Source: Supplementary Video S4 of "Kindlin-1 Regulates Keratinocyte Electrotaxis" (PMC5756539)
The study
The authors apply direct-current electric fields to cultured human keratinocytes and film their movement, to test the role of kindlin-1, a focal adhesion protein that binds integrins and is lost in the skin disease Kindler syndrome.

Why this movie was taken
To follow protrusion and retraction of the cell edge in a 200 mV/mm field. It shows computed cell outlines from the Quimp pseudopod analysis of time-lapse recordings, not raw images. Red marks protruding edge, blue retracting edge; other outline colours are not explained. Four labelled panels: NHK, normal human keratinocytes (top left); KS, patient-derived Kindler syndrome keratinocytes (bottom left); KS_WT, KS cells expressing wild-type kindlin-1–mCherry (top right); KS_MT, KS cells expressing kindlin-1–mCherry with the W612A mutation, which blocks integrin binding (bottom right). The field is horizontal: − is the cathode (left), + the anode (right). Plain black rectangles are empty layout space. Each panel has its own clock in minutes, from 5 to 115 or 120 min. No scale bar is visible.

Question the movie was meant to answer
Where does the cell edge protrude and retract during field exposure, how long do protrusions last, and does this differ among the four cell types?

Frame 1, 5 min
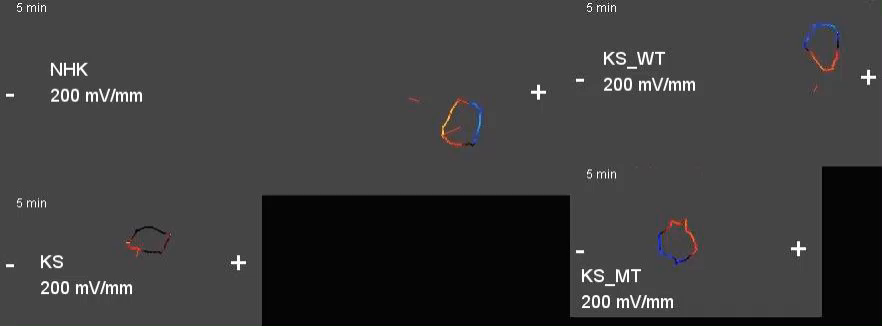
Each panel follows one keratinocyte, the migratory epidermal cell that closes skin wounds. In such cells, actin polymerisation generally pushes the leading edge out while actomyosin contraction pulls in the rear. Integrins clutch the matrix so that new protrusions hold, and kindlin-1 binds β-integrin tails to help activate them. Wounded skin generates its own electric field, and normal keratinocytes are known to migrate toward the cathode. The experiment asks whether cells without kindlin-1, or with kindlin-1 that cannot bind integrin, can still place and sustain protrusions along that cue.

At 5 min the normal cell is already polarised along the field, protruding mainly on its cathode-facing side and retracting on its anode-facing side. The rescued KS_WT cell also has a distinct front and rear, but its axis lies roughly across the field, so it has polarity without alignment yet. The KS_MT cell extends partly toward the anode and withdraws its cathode-facing edge. The KS cell shows short protruding stretches at both ends, more at the cathodal one, and little marked activity elsewhere, suggesting a weakly organised edge. With one cell per condition at one early moment, these differences may simply reflect polarity each cell had before the field acted; persistence is untested.

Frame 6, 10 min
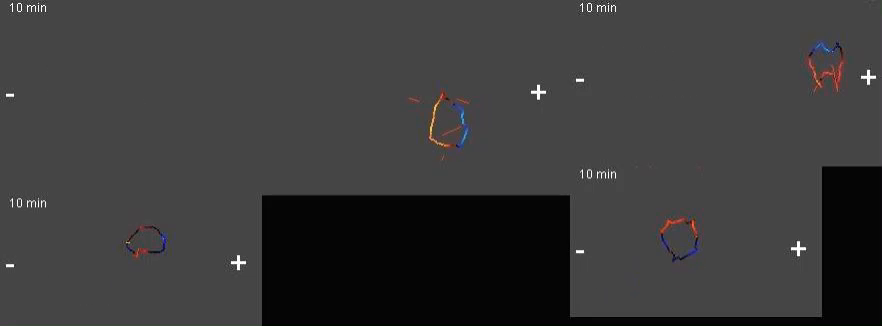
The normal keratinocyte keeps one front and one rear: its cathode-facing edge advances again while its anode-facing edge follows, carrying the whole cell about a third of its width toward the cathode in 5 min. Extension matched by rear withdrawal implies that new adhesions hold the front while the rear releases, probably with actin assembly ahead and myosin contraction behind.

The KS_WT cell also keeps its axis, but still across the field. Its front now extends as two prongs, and its rear caves in between two trailing points, perhaps where adhesions release late.

The other two cells reassign their edges. The KS cell withdraws the anodal end that was partly protruding, while its cathodal tip barely advances, so it shortens rather than travels. The KS_MT cell's anodal protrusion partly gives way to retraction, and its upper cathodal side switches to protrusion. Such short-lived protrusions would fit weak integrin clutching, but two time points cannot separate that from ordinary fluctuation.

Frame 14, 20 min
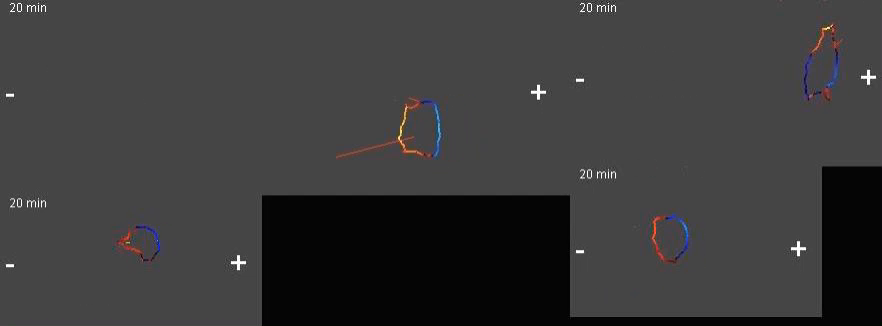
The normal keratinocyte holds its polarity: its cathode-facing edge advances and its anode-facing edge withdraws throughout, carrying it roughly three-quarters of its width toward the cathode in 10 min. The same front has now lasted across all the time points shown, as expected if adhesions keep stabilising new protrusion there.

The KS and KS_MT cells now line up with the field too. By 15 min both protrude cathodally and retract anodally, and both keep that arrangement at 20 min, which weakens my earlier suggestion of short-lived protrusions. Sensing the field's direction may therefore not require integrin-bound kindlin-1. Both travel much less than the normal cell, and the KS front narrows to a point, perhaps because it has little grip.

The KS_WT cell starts a new front at its former rear, and its old front end also reaches about a quarter of a width farther between 15 and 20 min. Pulled from both ends, it lengthens across the field by about two-thirds while its flanks draw in. Its prongs are probably still anchored, so expressing kindlin-1 has not yet aligned this cell.

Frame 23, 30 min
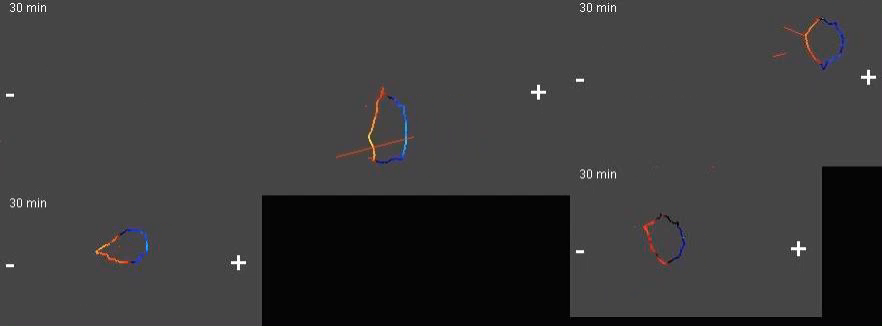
All four cells now carry their protrusion marking on the side facing the cathode, so alignment alone no longer separates them; how well protrusion becomes travel does. The normal keratinocyte again moves about three-quarters of its width in 10 min. Its lower flank bulges by about a fifth of a width in the first 5 min and gains nothing in the second, while the cathodal front persists, so side protrusions are not sustained as the front is.

The KS_WT cell aligns last. Its lower end pulls in by nearly half the cell's length, so the prongs I thought anchored let go. The rounded cell is marked as protruding on both sides at 25 min and only on its cathodal side at 30 min, yet it has gained no ground toward the cathode. The markings appear to blend edge motion over the steps either side of each time point, so they date such a turn only to within about 5 min. Releasing the old axis may have freed the cell to follow the field.

The KS cell's front stalls, then lunges about half a cell width into a teardrop, with the rear lagging. This weakens my suggestion that its pointed tip lacks grip. The KS_MT cell holds its cathodal front but creeps, perhaps limited by poor traction rather than sensing.

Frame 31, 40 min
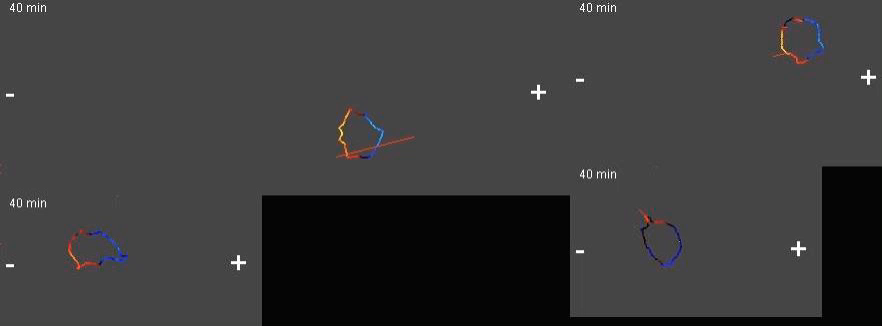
The normal keratinocyte keeps the same cathodal front and again travels about three-quarters of its earlier width, even as its long axis shortens by about a third and its rear narrows. Its polarity therefore outlasts a large change in shape, as expected if adhesions are continually renewed at the front.

The KS_WT cell now converts alignment into travel, moving more than half its width with front and rear in step. Prongs at its upper cathodal corner appear and are lost while the broad front persists.

The KS cell's pointed tip fills out into a broad front and advances about half a cell length. Its rear first follows, then leaves a narrow tail, probably where adhesion releases late. This movement further weakens my idea that poor travel marks kindlin-1 loss.

The KS_MT cell briefly extends an upper cathodal point, then loses most of its cathodal protrusion and stalls, keeping activity mainly at its upper end. Its front may be poorly sustained, though this could be a pause.

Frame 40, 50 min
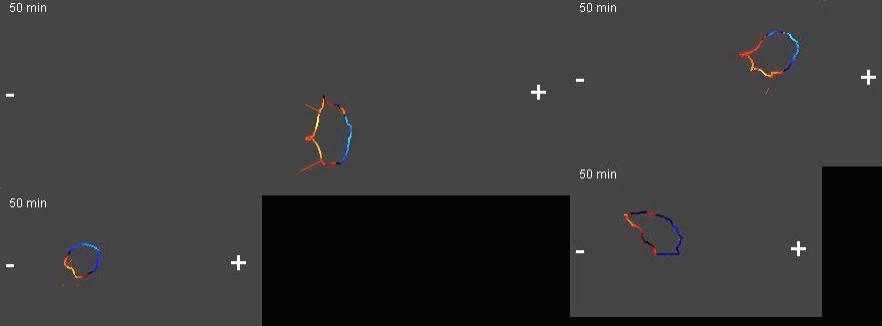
The normal keratinocyte still moves about 0.7 of its width cathodally in 10 min, now spreading across the field by over a third. Its crescent-like front carries a new central point while the rear stays in step, as expected if protrusion and adhesion renewal span the whole front.

The KS_WT cell draws a pointed tip from its cathodal front. The front gains nearly a cell width while the rear follows only about 0.6, so the cell elongates as it travels.

The KS cell pulls in its tail within 5 min, so that adhesion did release. Its front barely gains toward the cathode; protrusion turns to its lower cathodal side as its upper flank retracts, and the shortened cell slips sideways.

The KS_MT cell's stall was partly a pause: its upper cathodal tip advances in both steps. However, its anodal edge hardly moves, so the cell mostly stretches. Probably the front pulls too weakly to bring the rear along, or the rear releases poorly; outlines cannot distinguish these.

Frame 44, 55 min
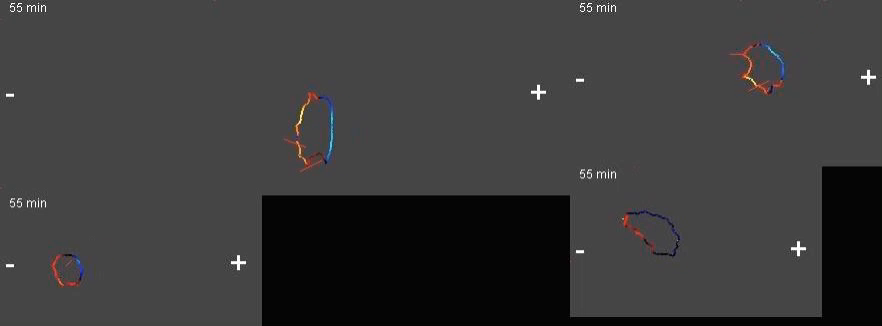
The normal keratinocyte consolidates its front. The edge on either side of its central point advances by roughly half the cell's width while the point itself gains less, so the protrusion is absorbed into a broader front. The anodal rear withdraws in step, keeping the cell moving cathodally. A local protrusion can thus fade while the front as a whole persists.

The KS_WT cell gives back some of its elongation. Its pointed tip gains no further ground and protrusion spreads to the lower cathodal side, leaving a notch between two points, while the rear keeps advancing. Contraction probably draws the body toward a front that still grips.

The KS cell resumes cathodal travel, about 0.4 of its width plus a smaller sideways drift. Protrusion now spans its cathodal and lower sides, so its sideways slip was not a lasting loss of direction.

The KS_MT cell barely moves. Protrusion is marked along its cathodal flank with little net gain and almost no rear retraction, again suggesting poor conversion of protrusion into travel.

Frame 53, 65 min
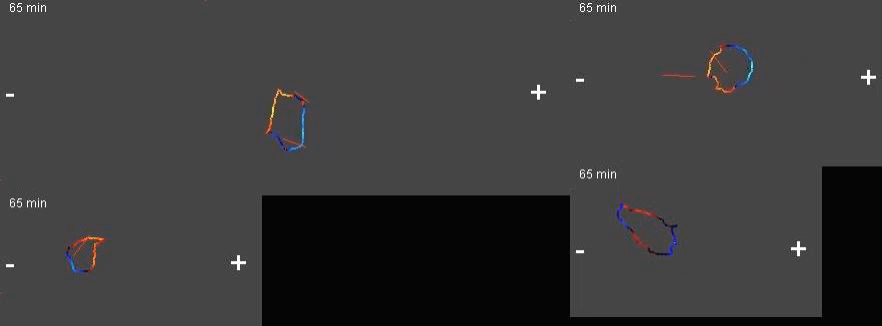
The KS cell reverses its direction even though the field still points the same way. Its outline hardly shifts from 55 to 60 min, then moves nearly half a cell width toward the anode and as far sideways by 65 min. It draws out an anodal point of more than half its earlier width while its cathodal edge pulls in by nearly half. The 60-min edges are already marked in the reversed pattern, but the markings blend neighbouring steps, so they do not show that new protrusion came before the body moved. Without functional kindlin-1, the front may be too weakly stabilised to hold out against competing protrusions. This corrects my reading at 55 min that directional control had simply resumed.

The normal keratinocyte withdraws its lower end, yet its cathodal front persists, carrying it about three-quarters of its width with the rear in step. The KS_WT cell matches that: its front fills the notch, overtakes a brief thin prong, and its rear follows by three-quarters of a width.

The KS_MT cell still barely travels. Its upper flank fills out by about a sixth of its length and its cathodal tip broadens with a slight gain. That tip is already marked as retracting, but its outline has not yet pulled back.

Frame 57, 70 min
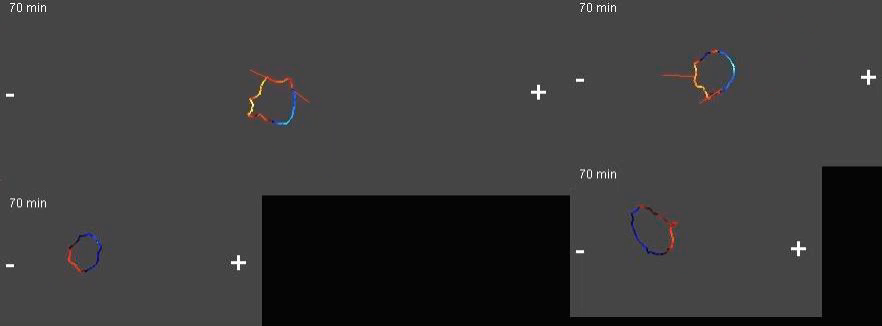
The KS cell's anodal push stops. It absorbs its anodal point as the neighbouring edge fills out and the cell rounds, with almost no net travel in 5 min. Protrusion is now marked on its lower cathodal side and retraction on its upper and anodal sides, although the outline has not yet moved cathodally. The reversal thus carried the body for only about 5 min before stalling, so neither direction is well maintained.

The KS_MT cell loses cathodal ground. Its cathodal tip pulls in by about a quarter of its length while its anodal edge stays where it was, so the cell shortens rather than travelling anodally. Its anodal edge is marked as protruding, but the outline shows no gain there, so this is a collapsed cathodal front rather than a proven switch of polarity. Both cells can orient cathodally but hold that front poorly, perhaps because adhesion feedback is weak.

The normal keratinocyte keeps its cathodal front, which advances about half a width as two lobes, while its upper side extends and its lower end withdraws, steering it obliquely. The KS_WT rear follows its front and slightly shortens the cell. The thin prong noted at 65 min may be an analysis mark, since such lines lie off the outlines.

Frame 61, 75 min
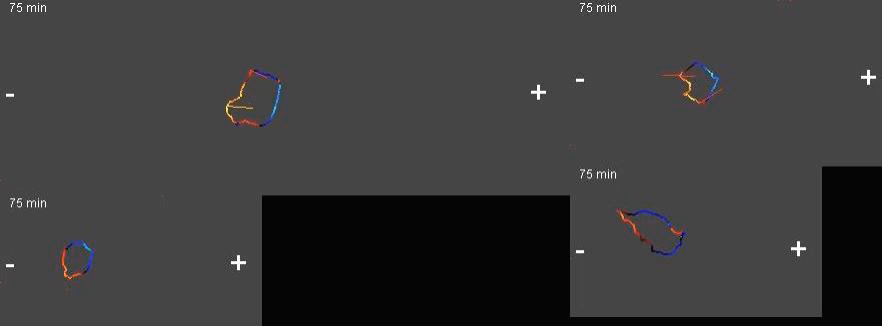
The KS cell moves toward the cathode again under the same field, so its loss of direction was temporary. It travels about a quarter of its width cathodally and a similar distance sideways, front and rear together.

The KS_MT cell rebuilds its lost cathodal front within 5 min. Its upper cathodal tip shoots out by about a third of the cell's width, while its anodal point edges slightly outward instead of following, so it lengthens by nearly half along the field. Integrin-bound kindlin-1 thus seems unnecessary for restarting a cathodal front. Extending at both ends without travel again suggests poor coupling of front to rear in the mutant cell.

The normal keratinocyte's cathodal front gains nearly half a width, led by its lower lobe, and its rear follows by a third. Its upper side stops extending, so the oblique steering was brief. The KS_WT cell keeps its front and rear in step, moving over a third of its width while its upper flank draws in.

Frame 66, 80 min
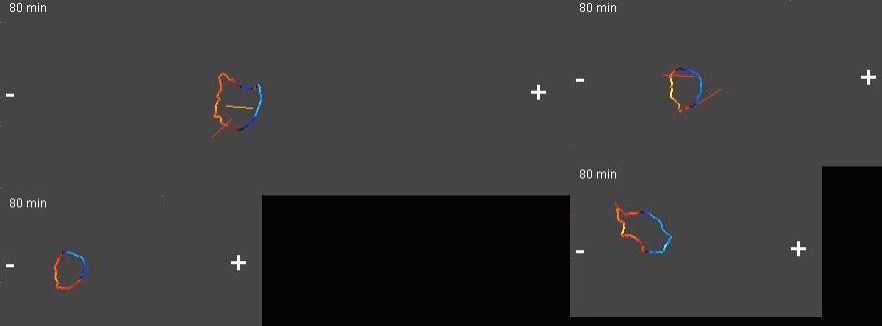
The KS_MT cell at last brings its rear along. Its anodal edge retracts by about a fifth of the cell's length, while the upper cathodal tip that shot out earlier holds its place and the flank beside it fills out into a broader front. The mutant front can therefore stay anchored while the body catches up. Coupling of front to rear looks delayed rather than absent, which softens my earlier reading; the contraction probably needed time to overcome the rear adhesions.

The normal keratinocyte shifts protrusion within its persistent front. The lagging upper part gains about half a width and the lower lobe less, erasing the recess between them, while the rear advances about a third. The KS_WT cell similarly flattens its notched front, and its rear gains more than its front, so it shortens.

The KS cell keeps its shape and polarity, moving about a quarter width cathodally and slightly farther sideways. Its recovered front has lasted another 5 min, but it still steers obliquely to the field.

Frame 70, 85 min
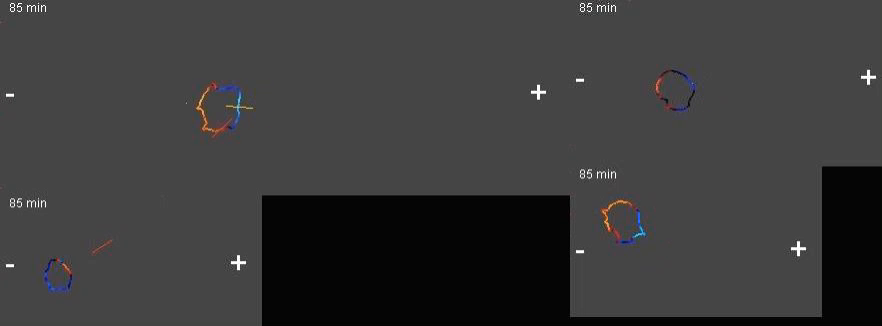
The KS_MT cell makes the largest move so far described for it. Its anodal edge retracts by nearly half the cell's length while its cathodal front advances by about a quarter, so the stretched cell shortens and rounds. A small anodal spur remains, probably where adhesion releases last. Front and rear therefore can couple without integrin-bound kindlin-1, though in cycles of stretching and then recoil, which further weakens my idea of poor traction.

The KS cell still travels, moving about a third of its width cathodally while its outlined area shrinks by about a quarter. Retraction now marks most of its edge, including the cathodal side, and protrusion only its upper anodal side. These markings blend neighbouring steps, as at 60 min, so they hint that the front is failing while the outline itself has so far only advanced.

The normal keratinocyte keeps its front, gaining about a third of its width, with the rear catching up slightly. The KS_WT front advances over 0.4 of a width, twice as far as its rear, but its edge is now only weakly marked, perhaps a pause.

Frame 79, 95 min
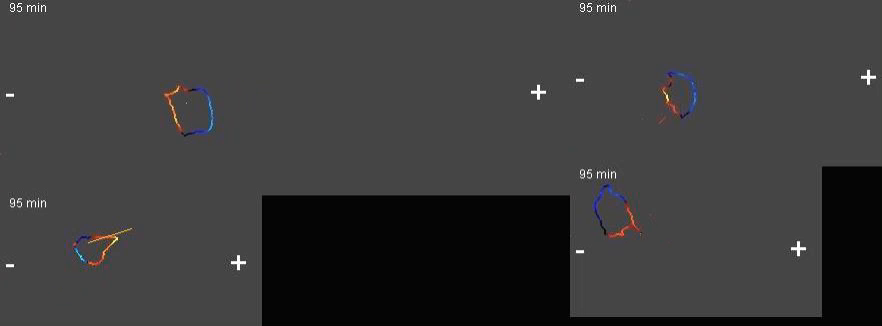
The KS cell now migrates toward the anode, against its earlier direction. Within 5 min its upper anodal side extends and its cathodal edge withdraws, and by 95 min the new front has drawn out to a point while the cathodal edge has retracted by about a full cell width. The earlier reversal carried the body for one step; this one carries it through two, so in this cell without functional kindlin-1 a mistaken front can persist, with working rear release. The defect looks more like holding the field's direction than moving.

The KS_WT pause was more than a pause. By 90 min its cathodal front has retracted, its lower anodal corner has protruded, and the whole cell has slipped back by about 0.2 of a width. By 95 min it has regained no ground, although cathodal protrusion is marked again. Restored kindlin-1 thus does not prevent lapses in this cell.

The KS_MT cell extends upward and slightly cathodally by 90 min and then barely moves. Its markings turn anodal, but its outline has not yet followed. The normal keratinocyte keeps its cathodal front, moving about 0.7 of a width even as the leading corner shifts from its lower to its upper end.

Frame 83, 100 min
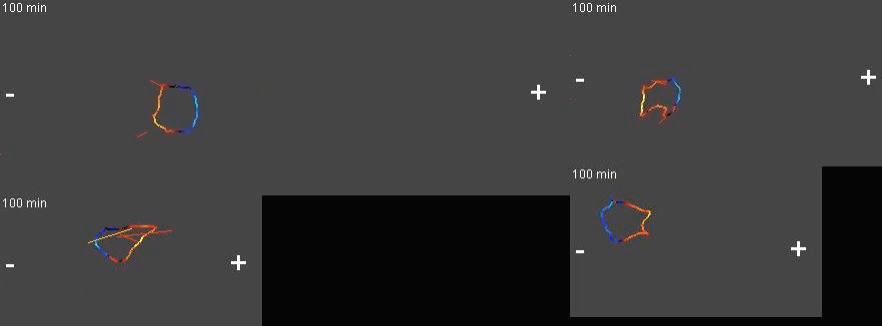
The four cells now split by kindlin-1 function, with the two lacking integrin-bound kindlin-1 both heading toward the anode. The KS cell's reversed front advances by nearly its previous length while its cathodal rear follows by about half that, so the cell elongates. This reversal has clearly outlasted the first, supporting a wrong front that maintains itself.

The KS_MT cell makes its first clear move toward the anode. Its anodal flank fills out by about 0.4 of a width into a broad two-pointed front, its upper end pulls in by about a third of its length, and its cathodal edge retracts slightly. As in the KS cell, the machinery works but the field's direction is not held.

The KS_WT cell resumes cathodal travel, its front gaining about 0.6 of a width and its rear nearly half, so its lapse lasted about 10 min. The normal keratinocyte's lower front gains about half a width, the upper corner much less, as its rear follows by a third.

One cell per condition cannot show that kindlin-1 causes this split.

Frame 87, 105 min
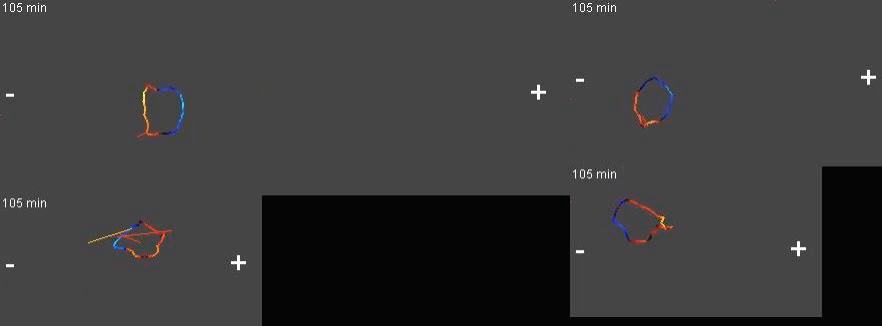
The KS and KS_MT cells carry on toward the anode, each now bringing its cathodal rear along. The KS cell's rear retracts by about 0.3 of its length, more than its anodal tip gains, so it shortens. Its lower anodal flank fills out, turning the pointed front into a broad one, as the KS cell did earlier when moving cathodally. The long straight lines stay put as the cell moves, so they are not cell edge.

The KS_MT cell narrows its two-pointed front to one anodal point, which gains about 0.3 of its width while the rear follows by 0.2. Its wrong-way travel has now lasted two steps in a row, and the close front-rear coupling again argues against a basic motility defect.

The normal keratinocyte's upper front catches up by about 0.4 of a width, and its rear follows by a third. The KS_WT cell fills its lower notch and advances obliquely, with only about 0.2 of a width of cathodal travel.

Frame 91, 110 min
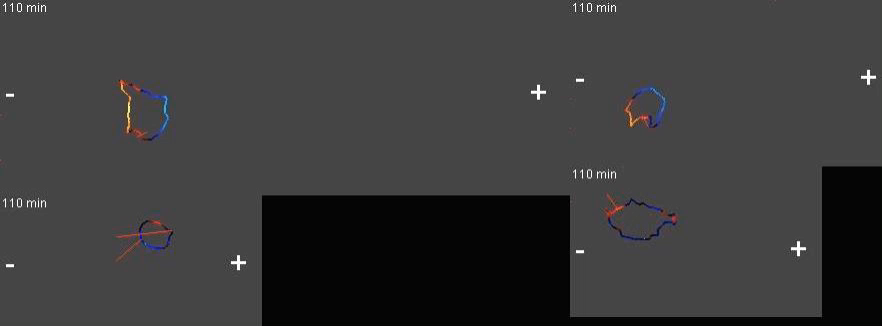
The KS cell's anodal front stalls. Its rear withdraws by about half the cell's length while its anodal tip gains little, leaving a small, rounded cell. Protrusion is faintly marked only along its upper side, with weak retraction on the cathodal and lower sides. Contraction seems to have outlasted protrusion, so the wrong-way front I called self-maintaining has a limited life, though the cell has not yet turned cathodally.

The KS_MT cell loses its single anodal front too and becomes bipolar. It extends at both ends along the field as its flanks draw in slightly, lengthening by about a fifth into a spindle with almost no net travel. Probably neither front suppresses the other, as a well-stabilised front would.

The normal keratinocyte advances its cathodal front and rear each by about 0.4 of a width, its upper corner extending further into a point. The KS_WT cell keeps steering obliquely: its upper flank retracts and two lower cathodal points form around a new notch, with about a quarter-width of cathodal travel.

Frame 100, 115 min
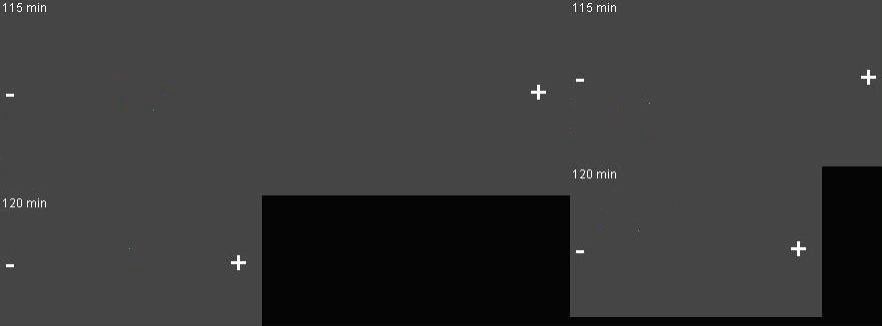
The KS and KS_MT cells both show cathodal protrusion again by 115 min on their own clocks, so neither has settled on the wrong direction. The KS cell's rounded edge breaks symmetry: its cathodal side advances about half a cell width into a lower point while its upper and anodal edges retract. The KS_MT cell resolves its two competing fronts into one. Its upper cathodal end extends, mostly across the field, as its anodal tip switches to retraction with little withdrawal so far. The bipolar state was therefore brief, and one front can suppress the other without integrin-bound kindlin-1. Whether the field steered these returns or chance did cannot be told from two cells.

The analysis then ends, the outlines disappearing from all four panels together, which says nothing about cell detachment or death. The normal and KS_WT cells have no outline after 110 min.

Over the movie, the normal cell kept one cathodal front throughout and KS_WT aligned late but then mostly held. The KS cell reoriented repeatedly and ended almost where it began, and the KS_MT cell gained only about one cell width. Kindlin-1's integrin binding probably helps maintain direction more than sense it, though one cell per condition cannot establish this.

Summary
A crawling keratinocyte protrudes at one side, probably by actin assembly, and retracts at the other, while adhesions hold the new front. The electric field biases which side becomes the front.

The normal cell was already polarised toward the cathode at 5 min and held that front through 110 min, travelling about seven cell widths by 95 min. The KS_WT cell first pointed across the field. It collapsed that axis, aligned at about 30 min and then travelled about four widths by 95 min, with a lapse between 85 and 95 min.

The KS and KS_MT cells both faced the cathode by 15–20 min but did not hold that direction. The KS cell moved anodally at 60–65 min and again from 85 to 110 min, ending almost where it began. The KS_MT cell stretched and recoiled, withdrew its cathodal tip at 65–70 min and travelled toward the anode at 95–105 min, for a net gain of about one width. Both showed cathodal protrusion again in their last outlines.

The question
The movie answers it partly. Protrusion concentrated on the cathodal side and retraction on the anodal side, continuously in the normal cell (5, 40, 70 and 95 min) and mostly after 30 min in KS_WT. KS and KS_MT also protruded cathodally, but their fronts were lost and remade. The normal front lasted about 105 min. The cathodal fronts of KS and KS_MT lasted roughly 40–50 min at first, with a pause at 40 min in KS_MT, and 15–20 min after restarting. The edge markings appear to average motion over about 10 min around each time point, so briefer protrusions are blurred and turns are best timed from the outlines. This suggests that integrin-bound kindlin-1 helps maintain direction rather than detect it. However, kindlin-2 can partly compensate for kindlin-1 in patient-derived KS keratinocytes (PMC3679067), so early alignment in KS does not exclude a kindlin role in sensing. One cell per condition, 5-min sampling and no field-off control leave both points open.

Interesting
First, the KS and KS_WT cells both began moving anodally between 85 and 90 min; KS_MT followed only at 95–100 min. This could be chance, or a shared disturbance such as a change in current, if the panels shared a recording, that normal cells tolerate. My confidence is low. Aligning many tracks with logged current, and deliberately interrupting the field, would test it.

Second, the KS_MT cell stretched at 75 min, pulled in its rear by a fifth of its length by 80 min and by nearly half by 85 min. Delayed rear release or slow build-up of contraction could explain this. I am fairly sure of the sequence but not the cause. Imaging paxillin and myosin with traction forces, with or without mild myosin inhibition, would separate these.

Third, the normal cell's leading points and lobes shifted along a stable front (50–55, 70–80 and 95–105 min). Polarity may be held across the whole front while local protrusions compete within it. My confidence is moderate. Faster imaging of actin and a Rac activity reporter, including in KS cells, would test this.

